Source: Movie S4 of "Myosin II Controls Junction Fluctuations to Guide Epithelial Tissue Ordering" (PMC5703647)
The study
The authors film the epithelium of the living Drosophila pupal notum, and ask how Myosin II and tension at adherens junctions (the adhesive contacts between neighbouring cells) relate to changes in junction length, neighbour exchange and cell packing.

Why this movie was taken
It is an example of a control laser ablation experiment, used to assess tension across single junctions. Control pupa (DE-cadherin-GFP with the pnr-GAL4 driver, no RNAi or overexpression construct), 12 to 13.5 h after puparium formation, region outside the midline. DE-cadherin-GFP, shown in white, marks the cell-cell junctions; the points where junctions meet are called vertices. A small spot on one junction is hit with a 720 nm multiphoton laser at t = 0, at a place indicated by a yellow star. Single panel, confocal, one frame per second, from 16 s before to 120 s after the cut, with the time printed in the frames. Scale bar 5 µm.

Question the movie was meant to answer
What, if anything, happens to the targeted junction, its two end vertices and the surrounding cells after the laser cut, and over what time?

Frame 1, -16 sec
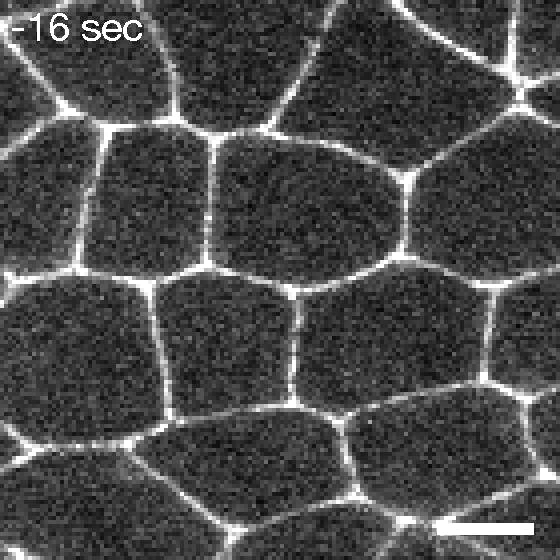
The notum epithelium is a single sheet of cells sealed to one another by belts of adherens junctions near their apical surface. DE-cadherin-GFP marks these belts: cadherins on neighbouring cells bind each other across the contact, and catenins link them to cortical actin, where Myosin II can pull. Each junction therefore carries line tension, set against adhesion, cell pressure and elasticity, and the pull of the junctions meeting it at each end. A still image cannot give that tension. Cutting one junction can, because the initial recoil speed of its two vertices reports the tension it bore, scaled by the drag of the surrounding material.

Sixteen seconds before the cut, the sheet is intact. The cells are polygons roughly 6 to 10 µm across, with continuous cadherin along their borders and stronger signal at many vertices, where several contacts converge. Most vertices join three cells, the usual stable packing, but one very short junction toward the edge of the field brings four cells almost together, so a neighbour exchange there is possible, though one frame cannot show its direction. Many junctions are nearly straight, which fits tension, while a few bow gently, probably from pressure differences between neighbours. The targeted junction is not yet marked.

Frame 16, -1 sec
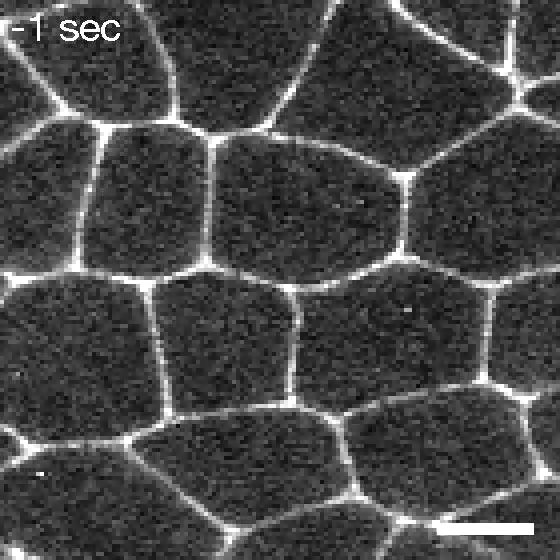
The sheet stays in mechanical balance through the last 15 seconds before the cut. Every cell keeps its neighbours and shape, and the vertices hold their spacing to within a pixel or so, apart from a slight drift shared by the whole field. Small flickers of DE-cadherin-GFP along the junctions do not build into any lasting gain or loss.

This stillness does not mean the junctions are slack. At each vertex the pulls of the meeting junctions, together with cell pressures, probably nearly cancel, so tension is stored without producing movement. Myosin-driven remodelling and neighbour exchange in such epithelia usually take minutes or longer, which fits the very short junction near the edge: it still holds its four cells in the same arrangement, neither collapsing nor lengthening clearly.

The interval therefore gives a quiet baseline, against which fast separation of two vertices after the cut could not be put down to ongoing rearrangement.

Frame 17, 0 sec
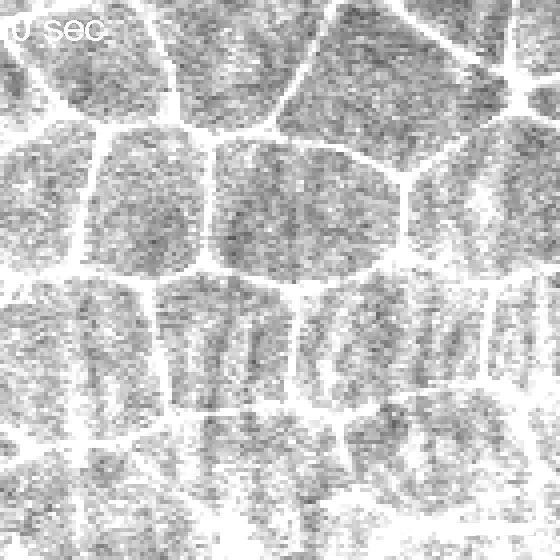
The laser pulse reaches the tissue in this frame, but the cell network has not yet visibly moved. The sudden brightness across the cells and their borders is light from the pulse flooding the detector, not a surge of cadherin, so DE-cadherin-GFP levels and any gap in a junction cannot be read here. The cell outlines that remain legible keep their shapes and neighbours, and their vertices sit where they were one second earlier.

At the focus, multiphoton absorption probably disrupts the junction and its actomyosin cortex within far less than a second. If that junction bore tension, its end vertices are now pulled by forces it no longer balances. Viscous and frictional drag prevents them from jumping at once; in comparable epithelia, recoil unfolds over seconds to tens of seconds. The targeted junction cannot be identified yet, so this frame serves as time zero for measuring vertex separation.

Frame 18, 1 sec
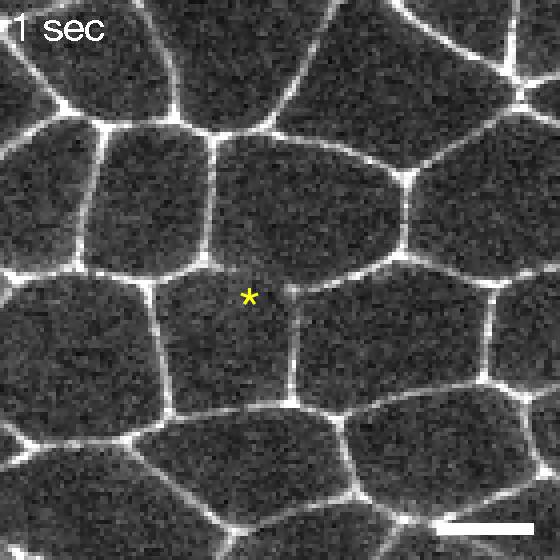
The cut junction is already recoiling. It is the contact between two neighbouring cells, and its end vertices, about 4.6 µm apart through the baseline, are now about 4.8 µm apart; both have moved outward while the vertices just beyond them have not. Roughly 0.2 µm in the first second is the tension readout this experiment is designed to give, and it is close to the recoil speed reported for wild-type junctions in the pupal notum, 0.19 ± 0.08 µm/s [PMC10959524]. Bleaching would darken the contact without moving its ends, so the laser has probably severed contractile actomyosin here. The displacement is small and one vertex is dim, so a single frame gives only a rough speed.

DE-cadherin-GFP is lost or much weaker along about 3 µm. A stub of little more than 1 µm remains at one end, while the loss reaches right up to the other vertex, which is dim itself, as is the first micrometre or so of the junctions leaving it. A broken belt, bleaching, or a brief shift of this region out of focus would each darken it, so the true size of the damage cannot be read yet. Both cells keep their outlines, with no sign of rupture.

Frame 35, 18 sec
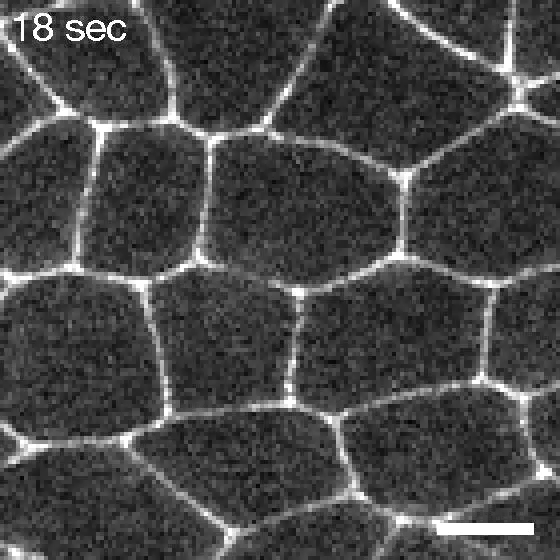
The severed junction has released tension: its two end vertices have recoiled from about 4.6 µm apart before the cut to 5.4 µm. About half of this gain comes in the first 3 seconds; the separation then slows to roughly 0.025 µm per second, as expected when stored tension relaxes against drag and the surroundings take up the load. After shared drift is discounted, the two vertices move by nearly equal amounts in the first 8 seconds, and by 18 the one dimmed by the pulse is only slightly ahead, so the release pulls on both ends. The contact continuing beyond that dimmed vertex shortens by about 0.3 µm to make room.

The dimmed vertex and the nearest 2 µm of the cut contact regain their DE-cadherin-GFP signal by 2 seconds. That is too fast for new synthesis, so most of that first darkness was probably reversible GFP darkening or a brief shift in focus. The lasting damage lies in the middle, where cadherin fades over about 10 seconds to a weak line and the depleted stretch widens from about 1 to 2 µm. A diffuse haze appears on both sides of the contact, either dispersed cadherin or membrane tilted out of the plane. The two cells keep their neighbours, with no visible wound.

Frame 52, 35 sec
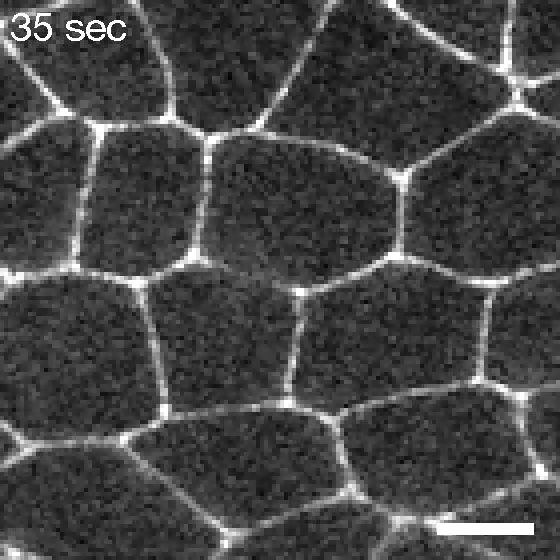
The junction's ends are still creeping apart after the fast recoil, at nearly 0.02 µm per second, which takes them from about 5.4 to 5.7 µm. This is only a little slower than during the previous ten seconds, so the surrounding network has not reached a new balance. The surrounding actomyosin and cadherin contacts are probably yielding under a load that the damaged contact no longer shares. The dimmed vertex travels somewhat farther than its partner, and the contact continuing beyond it has now shortened by about 0.5 µm in all. The smaller of the two cells widens, its apical area up by about 8%.

The break in the cadherin belt widens from about 2 to 3 µm. This is more than the contact lengthens, so the stubs at each end also lose DE-cadherin-GFP, shrinking to about 1.4 µm; their edges may be disassembling or tilting out of the focal plane. Between them a faint line persists within the diffuse haze, at roughly a quarter of its former strength, without steady recovery. A bleached but intact belt should not widen its gap this way unless it were also stretching or tilting. The cells keep their neighbours, with no opening wound.

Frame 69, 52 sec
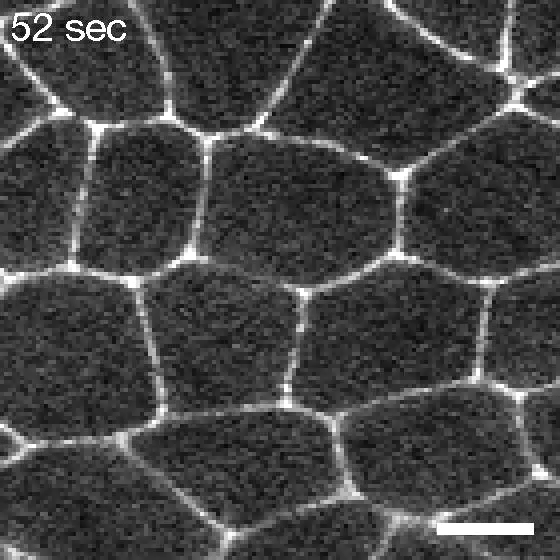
The cut contact keeps lengthening at about 0.02 µm per second, its end vertices going from about 5.7 to 6.1 µm apart. The unchanged pace suggests that the surroundings are flowing under sustained load rather than springing back, probably as actomyosin and cadherin contacts remodel, while the damaged contact pulls back too weakly to stop them. The two ends now differ: the vertex dimmed by the pulse moves about twice as far as the other during these 17 seconds, perhaps because its neighbours pull harder or yield more easily.

The stretch is passed to the adjoining contacts. The junction continuing beyond the dimmed vertex has shortened by about 0.65 µm since before the cut, and one at the other end by about 0.35 µm. The smaller of the two cells has widened apically by about 12%, while the cells beyond the two ends have lost about 4%.

DE-cadherin-GFP shows no rebuilding. The two stubs keep their length, so the added length lies in the depleted middle, now a little over 3 µm, where the faint line stays at about the same strength. It is much weaker than intact junctions, and the continued lengthening suggests that normal tension has not returned. The cells keep their neighbours.

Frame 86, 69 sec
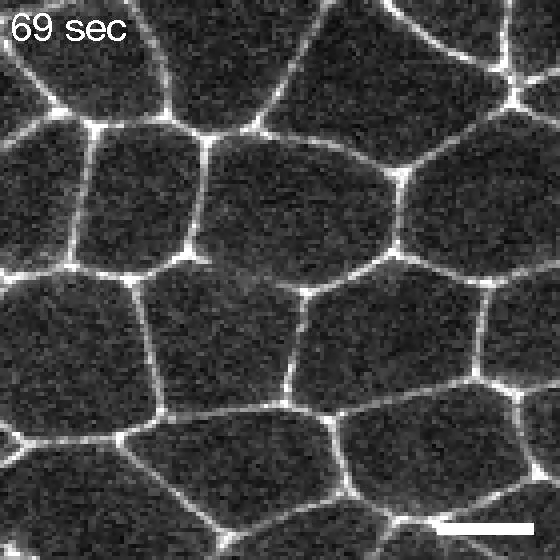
The separation of the cut junction's ends is slowing: about 6.1 to 6.3 µm in 17 seconds, roughly half the gain of the previous interval, with little left by the end. The pull on the two vertices is probably coming into balance with the stretched and compressed contacts around them. Almost all of the remaining movement belongs to the vertex dimmed by the pulse, while the other has nearly stopped.

The surrounding cells have taken up the change without exchanging neighbours. The contact that continues beyond the dimmed vertex is now about 0.8 µm, or one seventh, shorter than before the cut. The smaller of the two cells is about 15% larger apically, and the cells beyond the two ends are about 5% smaller, so the damage is confined to one contact but its mechanical effect reaches the adjoining cells.

DE-cadherin-GFP does not rebuild a belt. Bright stubs of about 1.4 µm remain at the ends, and the faint line between them neither gains nor loses signal over these seconds; its apparent breaks and returns from frame to frame are small for so weak a signal. The middle of the contact may hold little cadherin or lie partly out of the focal plane.

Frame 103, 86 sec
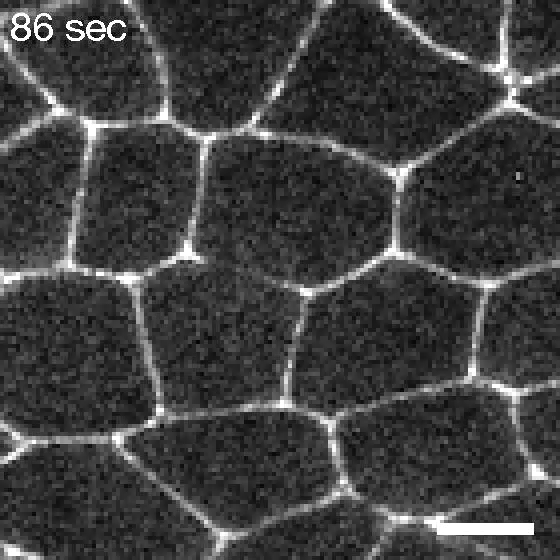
The cut junction has settled into a plateau: its end vertices stay about 6.3 to 6.4 µm apart over these 17 seconds. The fast recoil and the slow creep that followed have thus both run down. The neighbouring junctions and cell pressures probably now balance around a contact that carries little tension. The ends lie about 1.75 µm beyond their original spacing of about 4.6 µm, so the contact has lengthened by well over a third and has not regained enough contractility to pull them back.

The neighbouring cells hold their altered shapes as well: the smaller of the two cells stays about 16% larger apically, and the contact continuing beyond the dimmed vertex stays about 0.8 µm shorter than before the cut.

The DE-cadherin-GFP belt has not been rebuilt. About 3.5 µm of the contact carries only a weak line between the two stubs, with no gain in signal. Intact junctions stay continuous, so this is not a general loss of focus or signal. The two cells keep their neighbours, and nothing shows a purse-string closing or a wound opening. Repair, if it occurs, must take longer than this.

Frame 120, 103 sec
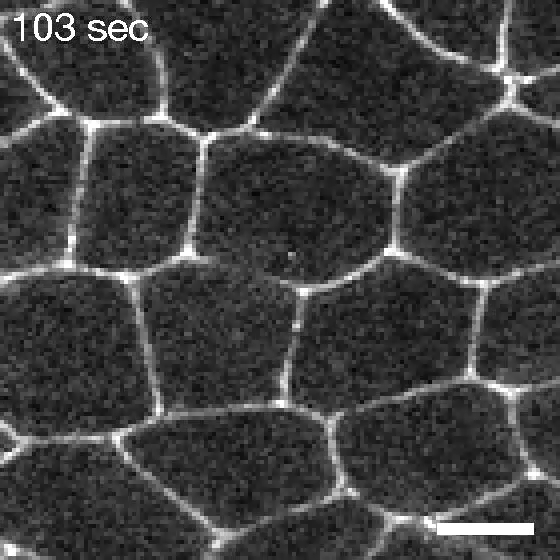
The cut junction has begun to shorten. From about 90 seconds its end vertices approach each other steadily, at roughly 0.012 µm per second, and by 103 they are about 6.2 µm apart, some 0.2 µm closer than on the plateau. The next vertices outward stay as far from each other as before, while the contact beyond the dimmed vertex regains about 0.15 µm, so this is a local reversal rather than a contraction of the whole field. Contractility may be returning to the damaged contact, or the contacts pulling on its ends may be relaxing. DE-cadherin-GFP reports neither Myosin II nor tension, so the two cannot be told apart. The ends are still about 1.6 µm beyond their starting spacing.

The cadherin belt remains discontinuous while this happens. A stub of about 1.4 µm reaches inward from each vertex, and more than 3 µm between them carries only a faint line that has not brightened. Any renewed pull therefore does not depend on a visibly rebuilt belt. The two cells keep their neighbours, and no wound opens.

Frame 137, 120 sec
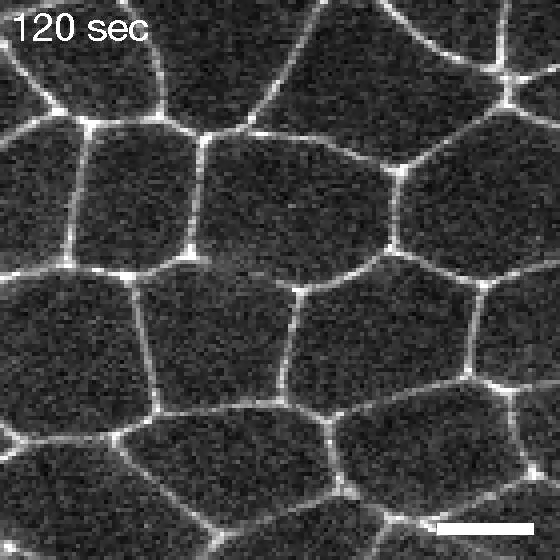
The cut junction goes on shortening. Its end vertices move from about 6.2 to 5.9 µm apart over these 17 seconds, at about 0.015 µm per second, with no pause. Since the plateau they have recovered about 0.45 µm, a quarter of the length gained after the cut, well beyond the drift of uncut junctions nearby, which change by less than 0.15 µm over 30 seconds. Most of this return belongs to the vertex that was not dimmed by the pulse; the dimmed one has come back little. The contact beyond the dimmed vertex lengthens again, and the smaller cell begins to narrow. Actomyosin may be reassembling at the damaged contact, or the surrounding junctions may be easing their pull. Part of the deformation is thus reversible, though the ends remain about 1.3 µm beyond their original 4.6 µm spacing.

DE-cadherin-GFP gives no sign of a rebuilt belt: a faint line still crosses more than 3 µm between the two stubs, no brighter than before. The cells keep their neighbours and no wound opens, and the short four-cell junction near the edge stays unresolved. Over two minutes, the cut shows tension release, slow yielding, and the start of a local mechanical recovery without visible repair of the belt.

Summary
The pupal notum epithelium is a sheet of cells joined by DE-cadherin belts coupled to contractile actomyosin, so forces on each vertex can balance without visible motion. From -16 to -1 s the cells hold their shapes and neighbours, and the target junction measures about 4.6 µm. The pulse floods the detector at 0 s, and by 1 s the junction has lost most DE-cadherin-GFP along about 3 µm and has already lengthened by 0.2 µm. About half of the gain to 5.4 µm at 18 s comes in the first 3 s: tension released against drag. Creep at about 0.02 µm per second follows, to 5.7 µm at 35 s and 6.1 µm at 52 s, slowing to a plateau near 6.3 to 6.4 µm at about 70 to 88 s, probably as the surrounding network yields. The vertices then approach steadily, to 5.9 µm at 120 s. Signal near one vertex returns by 2 s, but the middle of the contact stays faint. The two cells remain neighbours and no wound opens.

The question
The movie answers this clearly for the vertices and partly for the junction. The vertices recoil within seconds, creep until about 70 s, plateau, and from about 90 s recover a quarter of the separation. The 1, 18, 52, 86 and 120 s frames show this against the quiet baseline from -16 to -1 s. The junction was therefore under tension, and its first-second recoil of about 0.2 µm fits the 0.19 µm/s reported for wild-type notum junctions [PMC10959524]. The surroundings adjust without neighbour exchange: the smaller of the two cells widens apically by about 16%, the contact beyond one end shortens by about 0.8 µm, and the cells beyond the two ends shrink slightly. One cut gives no absolute tension or typical value, because drag is unknown and there are no replicates. Whether the belt was severed or displaced from focus remains open, as does the cause of the late shortening.

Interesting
1. The vertices approach each other from about 90 s, although DE-cadherin-GFP in the gap does not brighten. Contractility may return before a visible belt does, or the neighbours may ease their pull. The shortening is clear, about 0.45 µm and well above the drift of uncut junctions; its cause is not. Longer movies with Myosin II and F-actin reporters, plus a second cut, would test it.

2. The first loss of signal is not the lasting one. The dimmed vertex and the contact next to it are bright again by 2 s, whereas the middle fades over about 10 s and its gap widens from about 1 to 3.5 µm. The early darkness was probably reversible; the later gap may be lost cadherin or a tilted contact. Z-stacks with a membrane marker, and low-power bleaching without a cut, would separate these.

3. The two ends recoil almost equally at first, but during the creep the dimmed vertex moves about twice as far, ending near 1.1 µm against 0.6 µm. Initial recoil and slow yielding may thus depend on different properties: released tension, and how readily the neighbours remodel. Confidence is moderate from one cut. Varying the cut position along junctions, with Myosin II imaged, would test this.

